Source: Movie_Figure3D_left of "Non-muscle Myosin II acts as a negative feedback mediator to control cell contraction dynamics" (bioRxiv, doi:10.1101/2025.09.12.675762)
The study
The authors examine the signal network that controls cell contraction in adherent human U2OS cells, which involves the GTPase Rho, its activator GEF-H1 and non-muscle Myosin II. They use simulations, long-term expression of constitutively active ROCK1 (CA-ROCK1, a Myosin-activating kinase) and light-controlled recruitment of ROCK1.

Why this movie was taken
It is the control for cells expressing mCherry-CA-ROCK1. Live TIRF microscopy shows fluorescence close to the glass, at the attached cell surface. Two greyscale panels show the same field: left, labelled Control, should be mCherry alone; right, mCitrine-GEF-H1 C53R, a mutant that does not bind microtubules, used both to stimulate the network and to report local Rho activity, brighter where more is at the plasma membrane. The movie legend names mCherry-CA-ROCK1 but also says CA-ROCK1 is absent; the label and figure legend indicate mCherry control. Imaging started 42 h after plating on collagen-coated glass. Frames are 8 s apart; the printed clock runs from 00:00 to 23:04 min:sec. Scale bar 10 µm.

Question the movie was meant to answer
How is the GEF-H1 C53R signal distributed over the cell attachment area, and does it change over time, in a cell without CA-ROCK1?

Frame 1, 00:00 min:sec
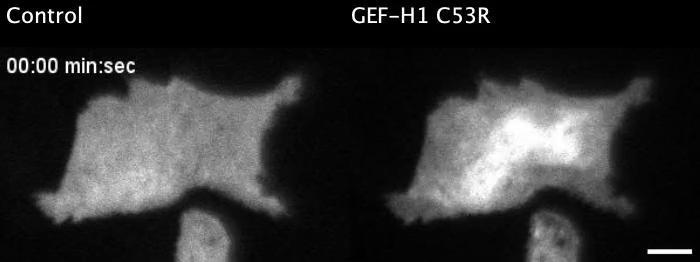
The system is the contraction network of an adherent U2OS cell. GEF-H1 loads Rho with GTP, and active Rho works through ROCK to switch on non-muscle Myosin II, which pulls on actin anchored at adhesions. In other work, active Rho also draws GEF-H1 to the membrane, amplifying itself, while Myosin II feeds back with a delay to inhibit GEF-H1; together these loops can generate pulses and travelling waves. Microtubules normally hold GEF-H1 inactive, but the C53R mutant escapes them, so it both drives the loop and marks where Rho is probably active. Without CA-ROCK1, Myosin activation depends on the cell's own kinases, and the movie asks what pattern results.

At the start, the cell is well spread, with inward-curved edges between protruding corners, as expected of a cell under tension between anchored points. GEF-H1 C53R is concentrated in a broad, bent band across the central attachment area and is much weaker toward the margins and corners. The mCherry control is comparatively even and shows no such band, so closer membrane contact or thicker cytoplasm is an unlikely cause; the band probably reflects recruitment by active Rho. The neighbouring cell, partly in view, has no comparable zone. One frame cannot tell whether this is a stable domain, a pulse or a passing wave.

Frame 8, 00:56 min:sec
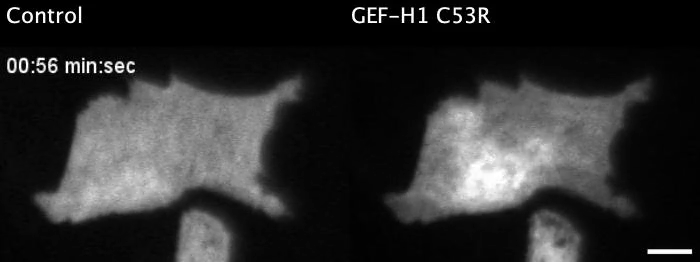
The Rho network is changing within tens of seconds, so the band was not a stable domain. By 00:16 GEF-H1 C53R has built up in the limb nearest the inward-curved edge facing the neighbour, while the opposite arm thins and is almost gone by 00:40. From about 00:32 a new lobe strengthens in the upper left part of the attachment area, and the main patch shrinks and turns mottled by 00:56. Gain on one flank and loss on the other look like a travelling zone, though neighbouring regions firing in sequence could appear similar.

Newly enriched membrane is probably where active Rho recruits more GEF-H1; the fading region is probably where delayed inhibition through Myosin II has caught up. Myosin is not imaged, so this is inferred. The mCherry control and cell outline stay nearly constant, arguing against changing membrane contact. Any contraction produced here is too small or too well anchored to move the edges visibly.

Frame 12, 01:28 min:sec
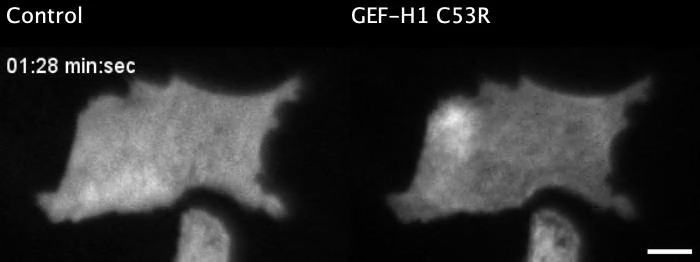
The active zone is shutting down across most of the attachment area and survives only at one side. GEF-H1 C53R leaves the large patch beside the inward-curved edge within about 16 s: it is dimmer at 01:04, and by 01:12 its side nearer the cell centre has cleared, leaving a band along the left side of the cell. That band then fades from its lower end, so by 01:28 only a compact upper left lobe remains.

Loss this fast fits GEF-H1 release into the cytosol, probably as Rho activity collapses under delayed inhibition. The lower central area, where the patch had been, ends slightly darker than its surroundings, which may mark a still-inhibited, refractory membrane. The lobe rose later and outlasts the patch, as expected if each site runs its own cycle with a delay. The mCherry control stays brightest along the lower left margin while GEF-H1 C53R disappears there, so lost membrane contact cannot explain the change.

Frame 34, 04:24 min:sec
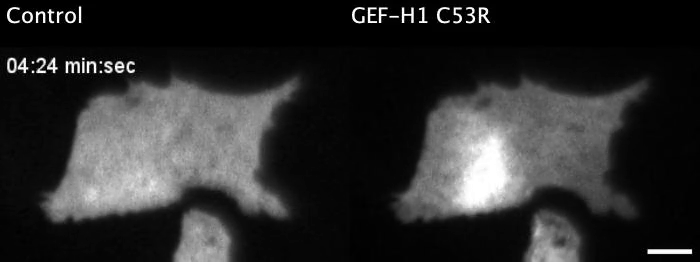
The Rho network completes a pulse at one end of the cell and then fires again at the other, so the same membrane can be excited repeatedly. As the left lobe shrinks, GEF-H1 C53R builds up by 02:00 in a separate patch at the opposite end, with no enriched membrane joining the two. This favours a new local ignition over a single wave crossing the cell. The patch is strong from 02:24 to 02:56, shrinks by 03:28 and is nearly gone by 03:52, when GEF-H1 C53R begins rising diffusely in the left half. By 04:24 an intense zone has formed there, reaching the lower edge.

This zone overlaps membrane that emptied around 01:12 to 01:28 and stayed quiet for over two minutes, consistent with recovery from inhibition, probably as local Myosin activity decays, followed by self-amplifying Rho activation. The mCherry control shows neither patch, and the cell outline barely changes, so these pulses cause no large contraction.

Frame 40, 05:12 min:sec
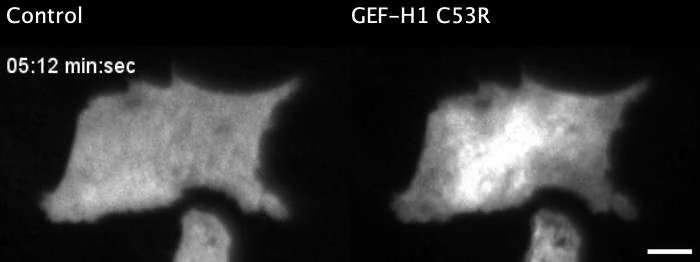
The active zone now spreads as a continuous front into adjoining membrane, unlike the separate ignition seen around 02:00. From 04:24 to 04:48 GEF-H1 C53R mainly widens around its core beside the lower edge. The zone then elongates diagonally toward the upper centre, its leading side advancing very roughly 10 µm by 05:12. Active Rho and GEF-H1 probably diffuse along the membrane and trigger amplification in neighbouring, recovered membrane.

The rear starts to shut down while the front still gains. The lower part develops a dim gap by 04:56 and is clearly mottled by 05:12, probably as delayed Myosin-linked inhibition takes hold. The display saturates in the core, so its decline may have begun earlier.

From 05:04 GEF-H1 C53R also rises more weakly in the upper right half, under 90 s after the patch at that end faded, so recovery there may be incomplete. The mCherry control and cell outline stay almost unchanged.

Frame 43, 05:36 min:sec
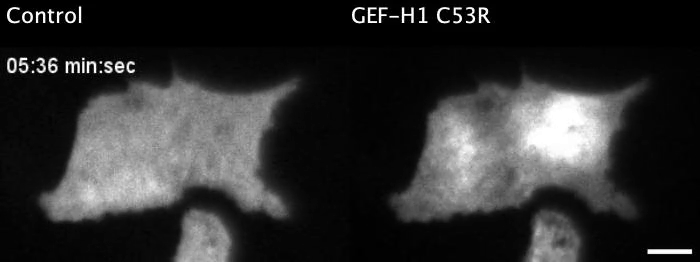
The active zone splits in two as its middle shuts down and its upper right front keeps firing. At 05:20 GEF-H1 C53R thins through the old core and brightens at two neighbouring sites in the upper right half. By 05:28 these have merged into an intense patch, and by 05:36 a dim gap separates it from a weaker remnant in the left half. The centre of activity has shifted about 14 µm in 24 s, but because the far site was already rising before the front arrived, spread and local ignition probably both contribute.

Upper right membrane that had nearly emptied at 03:52 is strongly active again about 100 s later, so the earlier suggestion of incomplete recovery there looks wrong. The cleared middle probably carries delayed Myosin-linked inhibition, which would keep the front from turning back; limited cytosolic GEF-H1 could also contribute. The mCherry control and cell outline stay nearly constant, so neither contact nor visible contraction accounts for the shift.

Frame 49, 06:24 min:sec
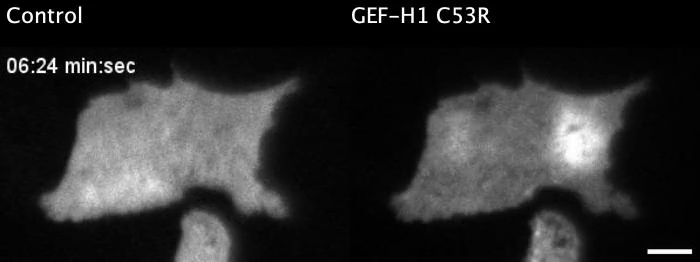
The active zone is now collapsing from behind, with little new membrane igniting ahead of it. The upper right patch gains slightly on its far side by 05:44. Its inner flank then loses GEF-H1 C53R step by step, retreating roughly 5–8 µm by 06:24, while the outer flank stalls short of the cell's right margin. This shifts the patch's centre outward mainly through loss at the rear, as expected if delayed Myosin-linked inhibition follows the path of earlier Rho activation. Why the front stops is unclear; membrane near the margin may be less excitable.

The left remnant shrinks to a small spot by 06:00 and is barely visible by 06:24, leaving the middle of the cell evenly low. Because the right patch shrinks even as the left one releases GEF-H1, competition for a limited cytosolic pool is unlikely to be the main cause of shutdown. The mCherry control and cell outline remain nearly constant.

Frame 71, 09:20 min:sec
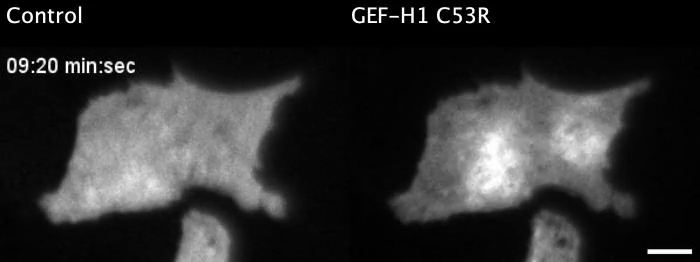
The Rho network almost falls silent, then fires again at the same end before activity appears across the cell. The right patch loses GEF-H1 C53R from its upper part first and is nearly gone by 07:20, leaving a faint lower remnant and a weak strip under the upper curved edge. That strip may seed the next pulse, which fills the upper right by 07:52 and is intense from 08:24 to 08:48. Its upper part thus recovers within about a minute of emptying, probably as delayed Myosin-linked inhibition relaxes.

Right-end pulses have now peaked roughly 3 min apart, whereas the lower centre-left waited more than 4 min before firing strongly by 09:20, suggesting different local rhythms. A weak extension toward the upper centre at 08:48 may have helped trigger this zone, but separate ignition remains possible. The right patch is already declining, and activity has shifted opposite to the 05:12–05:36 direction, so no fixed route is imposed. The mCherry control and outline barely change.

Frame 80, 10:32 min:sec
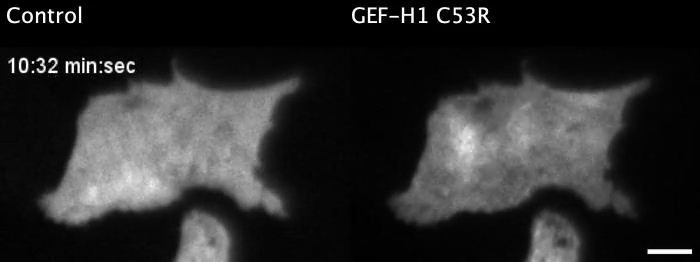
The centre-left zone runs a complete pulse of about a minute and then hands its activity to the upper left. GEF-H1 C53R fills the zone strongly by 09:36, and its core moves upward by 09:44–09:52 (display saturation hides the exact peak). The lower part turns mottled and weakens first, and the left flank brightens by 10:08. Two upper remnants persist at 10:24, and only the upper left lobe stays strong at 10:32. Delayed Myosin-linked inhibition probably clears membrane in roughly the order it fired.

This resembles 00:56–01:28, when the lower centre also emptied before the upper left lobe, so local membrane properties may favour some sequences even without a fixed route.

The right patch shrinks toward its margin and is nearly gone by 09:52. The central zone hardly spreads that way, perhaps because recently active membrane remains refractory. mCherry dips by only about 3–4% along the lower margin as GEF-H1 falls by about half, so release is not mainly lost contact. The small dip could come from slight local thinning as the cortex contracts, but that is a guess.

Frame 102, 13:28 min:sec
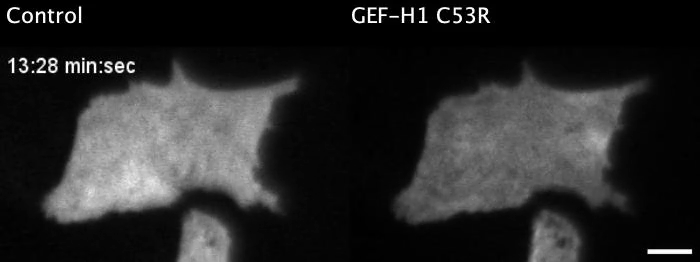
The right end fires its fourth large pulse while the left half falls silent. GEF-H1 C53R fills the right end by 11:04, as the upper left lobe dwindles, and is intense from 11:28 to 12:00. A weak strip under the upper curved edge again precedes the pulse, supporting a local seed there. Peaks remain roughly 3 min apart, whereas the left half stays low after 11:28, strengthening the case for different local rhythms.

Shutdown starts on the lower inner flank at about 11:45–12:00, while the upper part is still intense, and reaches the upper inner flank by 12:24–12:32. Only a small spot under the upper edge is left at 12:56. Part of the vacated membrane is darker than its surroundings, probably an undershoot under delayed Myosin-linked inhibition. By 13:28 that spot has faded and GEF-H1 C53R rises modestly beside the right margin, so the earlier idea that membrane there is less excitable looks doubtful. The mCherry control shows no matching pulse, and the outline changes only slightly at the lower corners.

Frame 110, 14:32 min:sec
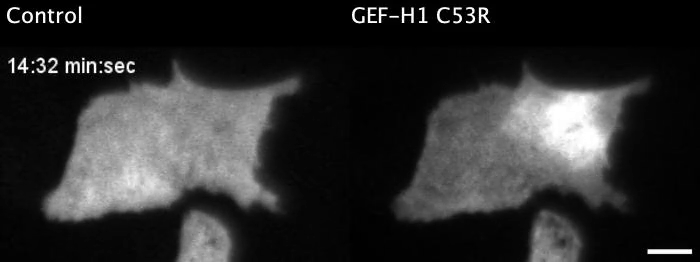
The right end fires its fifth large pulse, keeping its roughly 3 min rhythm, and activity now spreads into the upper centre. GEF-H1 C53R rises first beside the right margin and more weakly under the upper curved edge. These sites join by 13:52, and the patch intensifies steeply from 14:00 to 14:24, as expected once Rho-driven GEF-H1 recruitment feeds back on itself. The upper strip is therefore not the only seed; this pulse probably has two.

The patch first gains mostly in place. Membrane toward the upper spike then rises faintly from 14:08, and the edge of the zone moves about 8 µm toward it between 14:16 and 14:32, most of that in the last 8 s. The faint rise ahead of the edge suggests that this membrane was already nearing threshold, with the neighbouring pulse perhaps triggering it.

The small dark slit inside the patch predates the pulse and has a faint mCherry counterpart, so it is probably local structure or poorer contact rather than inhibition. The patch around it stays saturated at 14:32, so no shutdown can be read there yet. The left half stays quiet, and the mCherry control and outline barely change.

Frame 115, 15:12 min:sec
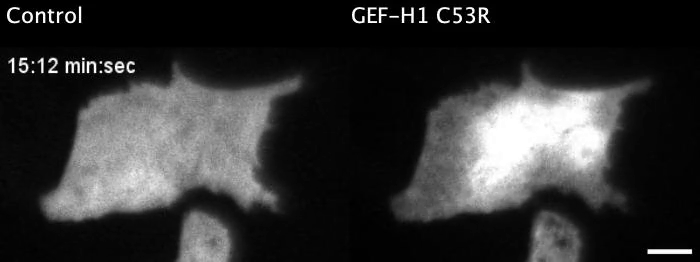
The Rho network sends a continuous front out of the right-end pulse and ignites the centre-left, which had been quiet since 11:28. GEF-H1 C53R first intensifies in the upper centre by 14:40–14:48. Its leading side then advances leftward, and from 15:04 mainly down toward the lower centre-left, covering roughly 10–15 µm in 40 s. No separate seed appears ahead of it, so neighbour-to-neighbour amplification is more likely here than at 09:20.

Centre-left membrane has now fired strongly near 00:30, 04:30, 09:30 and 15:10, about 4–6 min apart, against about 3 min at the right end. The right pulse near 11:45 failed to spread there but this one succeeds, suggesting that slower recovery from Myosin-linked inhibition gates the handover.

Behind the front, the right patch weakens only slightly on its lower inner flank from about 14:56. A small dim hole becomes visible inside it by 15:12, but mCherry is faintly dimmer at the same spot, so local structure or poorer contact is as likely as early shutdown. The mCherry control shows no matching wave, and the outline barely changes.

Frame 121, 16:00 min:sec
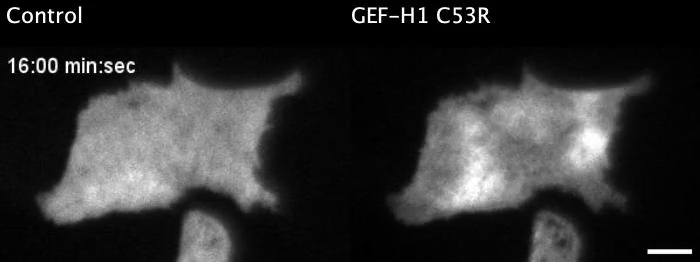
The Rho network finishes its broad sweep and shuts down from the middle, splitting one active zone into two. The front first completes its run, with GEF-H1 C53R reaching the lower edge by 15:20–15:28. It enters the left flank only weakly, although the upper left gains steadily through 16:00. The upper centre and inner flank turn mottled from 15:28. By 16:00 the middle has cleared and the upper centre keeps only a weak remnant, leaving a shrinking centre-left band and a compact patch near the right margin. The upper centre thus stays strongly active for roughly a minute, and its decline before the later-firing lower centre-left fits delayed Myosin-linked inhibition following the front. The mottling probably reflects uneven local inhibition.

The right patch breaks this order, since it fired first yet remains the brightest site; inhibition there may be weaker or slower. Its small dim hole persists at the same place with a faint mCherry counterpart, which makes local structure more likely than shutdown there. The mCherry control stays even in the middle as GEF-H1 leaves, and the outline barely changes.

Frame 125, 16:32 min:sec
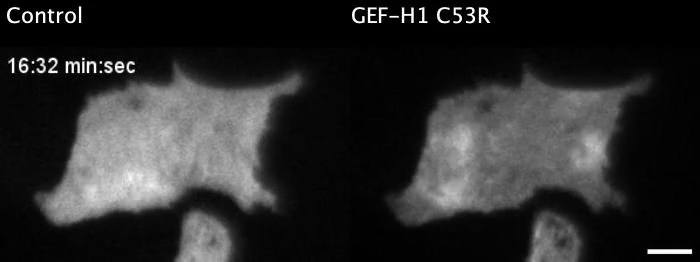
The Rho network is now shutting down across nearly the whole attachment area. The upper centre loses its last enrichment of GEF-H1 C53R by 16:16, leaving the middle evenly low. In the left half, the inner side of the band clears first, so the band narrows to a strip by 16:08–16:16. It then fades, and its peak shifts a few micrometres toward the left margin, leaving two weak spots by 16:32. The upper left thus peaks only at about 16:08, after the lower centre-left has begun to empty, as at 01:28 and 10:32. Loss at the rear without a strong advance ahead fits delayed Myosin-linked inhibition overtaking a front that has stalled at the left flank.

The right patch persists longest, shrinking to a disc and then fading to a broken ring. Its dim core is the small hole present since about 15:00, so the ring shape probably owes more to local structure than to a core inhibited first.

mCherry stays even across the middle and brightens slightly along the lower margin as GEF-H1 leaves, so lost contact is not the cause. The outline barely changes.

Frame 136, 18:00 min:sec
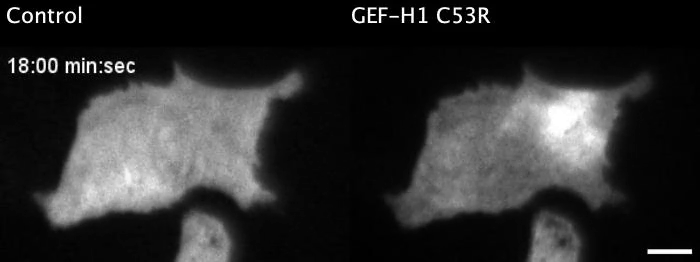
The right end falls briefly quiet and then fires its sixth large pulse, about 3.5 min after the last, a slightly longer wait than before. By 16:48 GEF-H1 C53R has left the right patch, whose inner flank dips below its surroundings, probably an undershoot under delayed Myosin-linked inhibition. The strip under the upper curved edge is already weakly enriched, and membrane beside the right margin follows. Both sites are clear by 17:20, and the pulse then climbs steeply into one large zone by 17:44–18:00, supporting two seeds that feed a self-amplifying rise. The dipped membrane refills within about 70 s, so inhibition there is probably short-lived.

The small slit persists through quiet and active phases, strengthening the case for local structure.

A weaker arm reaches diagonally through the upper centre from 17:44. The left half loses its last remnants and stays quiet, as expected if it is still recovering from its sweep near 15:10. The mCherry control shows no matching pulse, and the outline changes little beyond the corners.

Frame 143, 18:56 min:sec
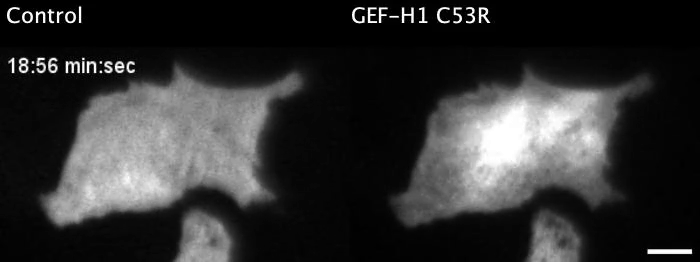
The right-end pulse hands its activity to the upper centre, which becomes the dominant Rho zone and extends into the centre-left. The faint arm seen at 18:00 fills from its right-hand side as a continuous front, which runs on to the lower centre-left and covers about 20 µm by 18:56, roughly 0.35 µm per second. This is close to the pace of the sweep near 15:00 and fits neighbour-to-neighbour amplification. The faint arm ahead of it suggests that part of this membrane was already near threshold.

The right patch weakens from about 18:24, and its lower part turns mottled as the slit widens, probably through delayed Myosin-linked inhibition. Competition for cytosolic GEF-H1 could contribute, since the new zone rises meanwhile.

The centre-left is firing again under 4 min after its last sweep, the shortest interval so far, so its timing is not fixed; incoming activity from the right probably helps set it. The mCherry control shows no matching shift, and the outline barely changes.

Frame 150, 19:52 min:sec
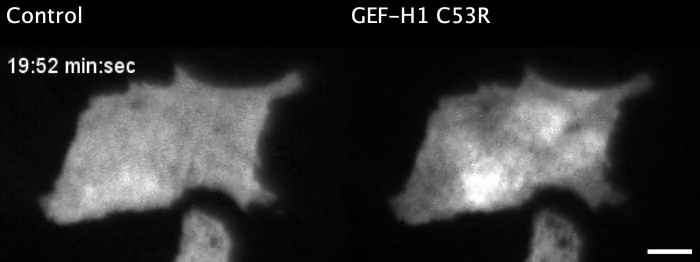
The Rho network carries its front to the lower edge and then shuts down behind it, much as in the sweep near 15:10. The GEF-H1 C53R core moves from the upper centre to the lower centre-left by 19:28, roughly 8 µm in 32 s, filling membrane directly ahead of it. This fits neighbour-to-neighbour amplification, and the front again hardly enters the far left flank.

The upper centre loses its peak from about 19:12, and by 19:52 the middle has thinned, leaving a shrinking patch at the lower edge, an upper-centre remnant and a weak right patch. Delayed Myosin-linked inhibition probably follows the front. Because these zones weaken together after 19:36, competition for cytosolic GEF-H1 is unlikely to drive the shutdown.

A dark dip opens in the upper left, but mCherry darkens slightly there too, so reduced contact or local structure may add to any undershoot. Elsewhere the mCherry control shows no matching wave, and the outline barely changes.

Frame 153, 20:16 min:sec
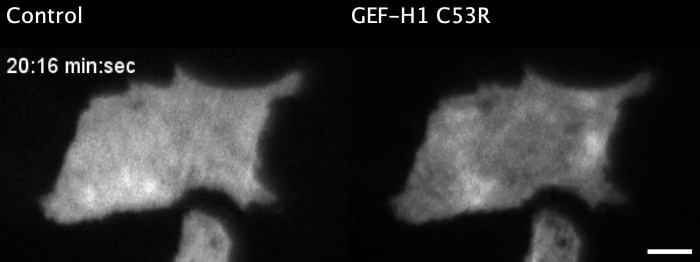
The Rho network shuts down across the middle of the cell, leaving activity mainly at its flanks. The upper centre loses GEF-H1 C53R within about 24 s, passing through a weak band under the upper spike at 20:08. The lower centre-left patch shrinks to a mottled spot. This emptying behind the sweep again fits delayed Myosin-linked inhibition.

The right patch loses its inner side, so that by 20:16 it is a narrow remnant against the right margin with a smaller one under the upper curved edge. The marginal site holds its level until 20:00 and then fades, so it stands out only because its surroundings empty first. These are the two sites that seeded earlier right-end pulses, and here they are also the last to shut down, which suggests that membrane there sustains Rho activity more easily. No zone gains strongly as the others release GEF-H1, which further weakens competition as an explanation. The upper left flank gains modestly, perhaps a late-firing lobe as at 01:28 and 10:32.

The upper left dip shrinks to a small dark spot matched in mCherry, supporting local structure there. mCherry holds steady along the lower margin as GEF-H1 leaves, so lost contact is not the cause.

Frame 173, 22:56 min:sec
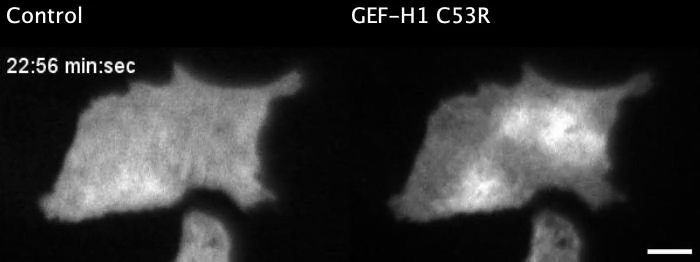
The Rho network falls silent across the whole attachment area and then fires at several sites almost together. The last right-margin remnant fades, and by 20:40 only the upper left lobe holds GEF-H1 C53R, again firing late; by 21:12 the signal is evenly low.

The right end re-ignites faintly beside its margin by 21:36 and climbs steeply into an intense seventh pulse by 22:32. This peak comes over 4 min after the last, so the 3 min rhythm is not fixed. The sixth pulse faded unusually slowly, with the right margin still enriched past 20:00, so the longer wait may simply follow a longer active phase and the inhibition it left behind.

A weak arm in the upper centre then intensifies by 22:56. The lower centre-left instead starts from its own spot at the lower edge, clear by 22:32 before the arm arrives, so separate ignition is more likely than the earlier sweeps' front. Shared recovery during the silence probably left both regions excitable. The mCherry control shows no matching rise, and the outline barely changes.

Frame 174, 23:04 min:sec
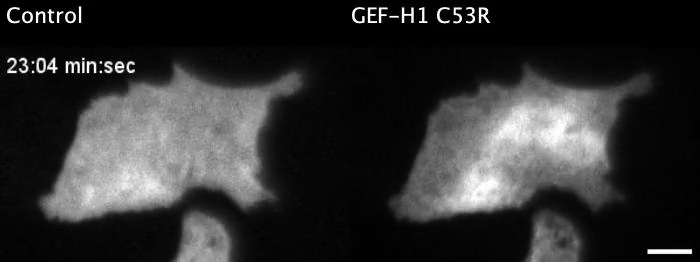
The Rho network joins its separate active zones into one bent band across the cell. In 8 s GEF-H1 C53R rises in the membrane between the upper-centre arm and the lower centre-left patch, while both zones intensify and extend toward each other. Filling from both sides fits two separately ignited zones that recruit the recovered membrane between them, probably through Rho-driven GEF-H1 recruitment. The core of the right patch dims slightly and shrinks, perhaps the start of delayed Myosin-linked inhibition, though one frame step is weak evidence.

The band resembles the one at 00:00, so that pattern was probably also a momentary state of the same dynamics. Over 23 min, this cell without CA-ROCK1 shows recurrent pulses and propagating zones, with partly preferred sites and sequences but no fixed period or route. The mCherry control remains largely even and the outline barely changes, so the network cycles without visible large-scale contraction.

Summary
In this U2OS cell, GEF-H1 activates Rho. From other work, active Rho recruits more GEF-H1, while Myosin II inhibits it after a delay, making the network excitable (PMC7710677). GEF-H1 C53R and a Rho sensor follow the same dynamics in such cells (PMC13646499), so local enrichment here probably marks active Rho.

The central band at 00:00 broke up within about a minute, and pulses and travelling zones followed for 23 min. The right end then fired seven large pulses (about 02:40, 05:45, 08:30, 11:50, 14:30, 18:10, 22:32), mostly 3–3.5 min apart. The lower centre-left peaked near 00:30, 04:50, 09:45, 15:35 and 19:25 and was rising again at 23:04. Some activity spread as continuous fronts (04:48–05:12, 14:40–15:28, 18:00–19:28), at roughly 0.35 µm per second in the last two; elsewhere sites ignited separately (02:00, 22:32). Membrane behind fronts usually cleared within about a minute and later fired again, consistent with delayed inhibition and recovery, although Myosin was not imaged. After near-silence at 21:12, separate zones joined into another bent band at 23:04. The attachment area stayed within about 1–2%; the upper curved edge crept out about 2 µm and the right margin withdrew by 1–2 µm, so pulses caused no visible large-scale contraction.

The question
The movie answers this clearly for one cell. GEF-H1 C53R is unevenly distributed and changes continually: it concentrates in one or a few zones, often 10 µm or more across, that appear, move, split and fade within tens of seconds to minutes. The shown frames place activity in a central band (00:00), two separated zones (05:36), the right end (14:32, 18:00) and a band again (23:04); 14:40–15:28 shows propagation best. The mCherry control lacks matching waves, showing only small delayed dips, so changing membrane contact is not the main cause. The movie answers only partly what drives this: Rho and Myosin are not measured, C53R itself stimulates the network, and the effect of CA-ROCK1 needs the partner movies.

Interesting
1. The right end usually fires about every 3 min, the centre-left about every 4–6 min. Local recovery or excitability may differ. The difference is fairly clear here, but from few cycles. Image Myosin II alongside GEF-H1 in many cells and compare local Myosin decay with firing intervals.

2. Pulses at the right end often start beside the margin or under the upper curved edge. The upper left lobe peaks late, about 25–65 s after the lower centre-left, in all five cycles (01:28, 05:12, 10:16, 16:08, 20:24). Adhesions or curved, tense edges may set these sites. Recurrence is fairly sure, the cause a guess. Label adhesions and actin, and impose cell shape with micropatterns.

3. mCherry dips by about 2–4% roughly 25–30 s after GEF-H1 peaks at the lower centre-left and the right end. Myosin II recruitment peaks about 40 s after Rho in these cells (PMC13646499), so local contraction may slightly thin or lift the cell there. The timing is fairly consistent at these two sites but not in the upper centre, and the cause is a guess. Image Myosin II with a membrane marker and mCherry, with and without Myosin inhibition.

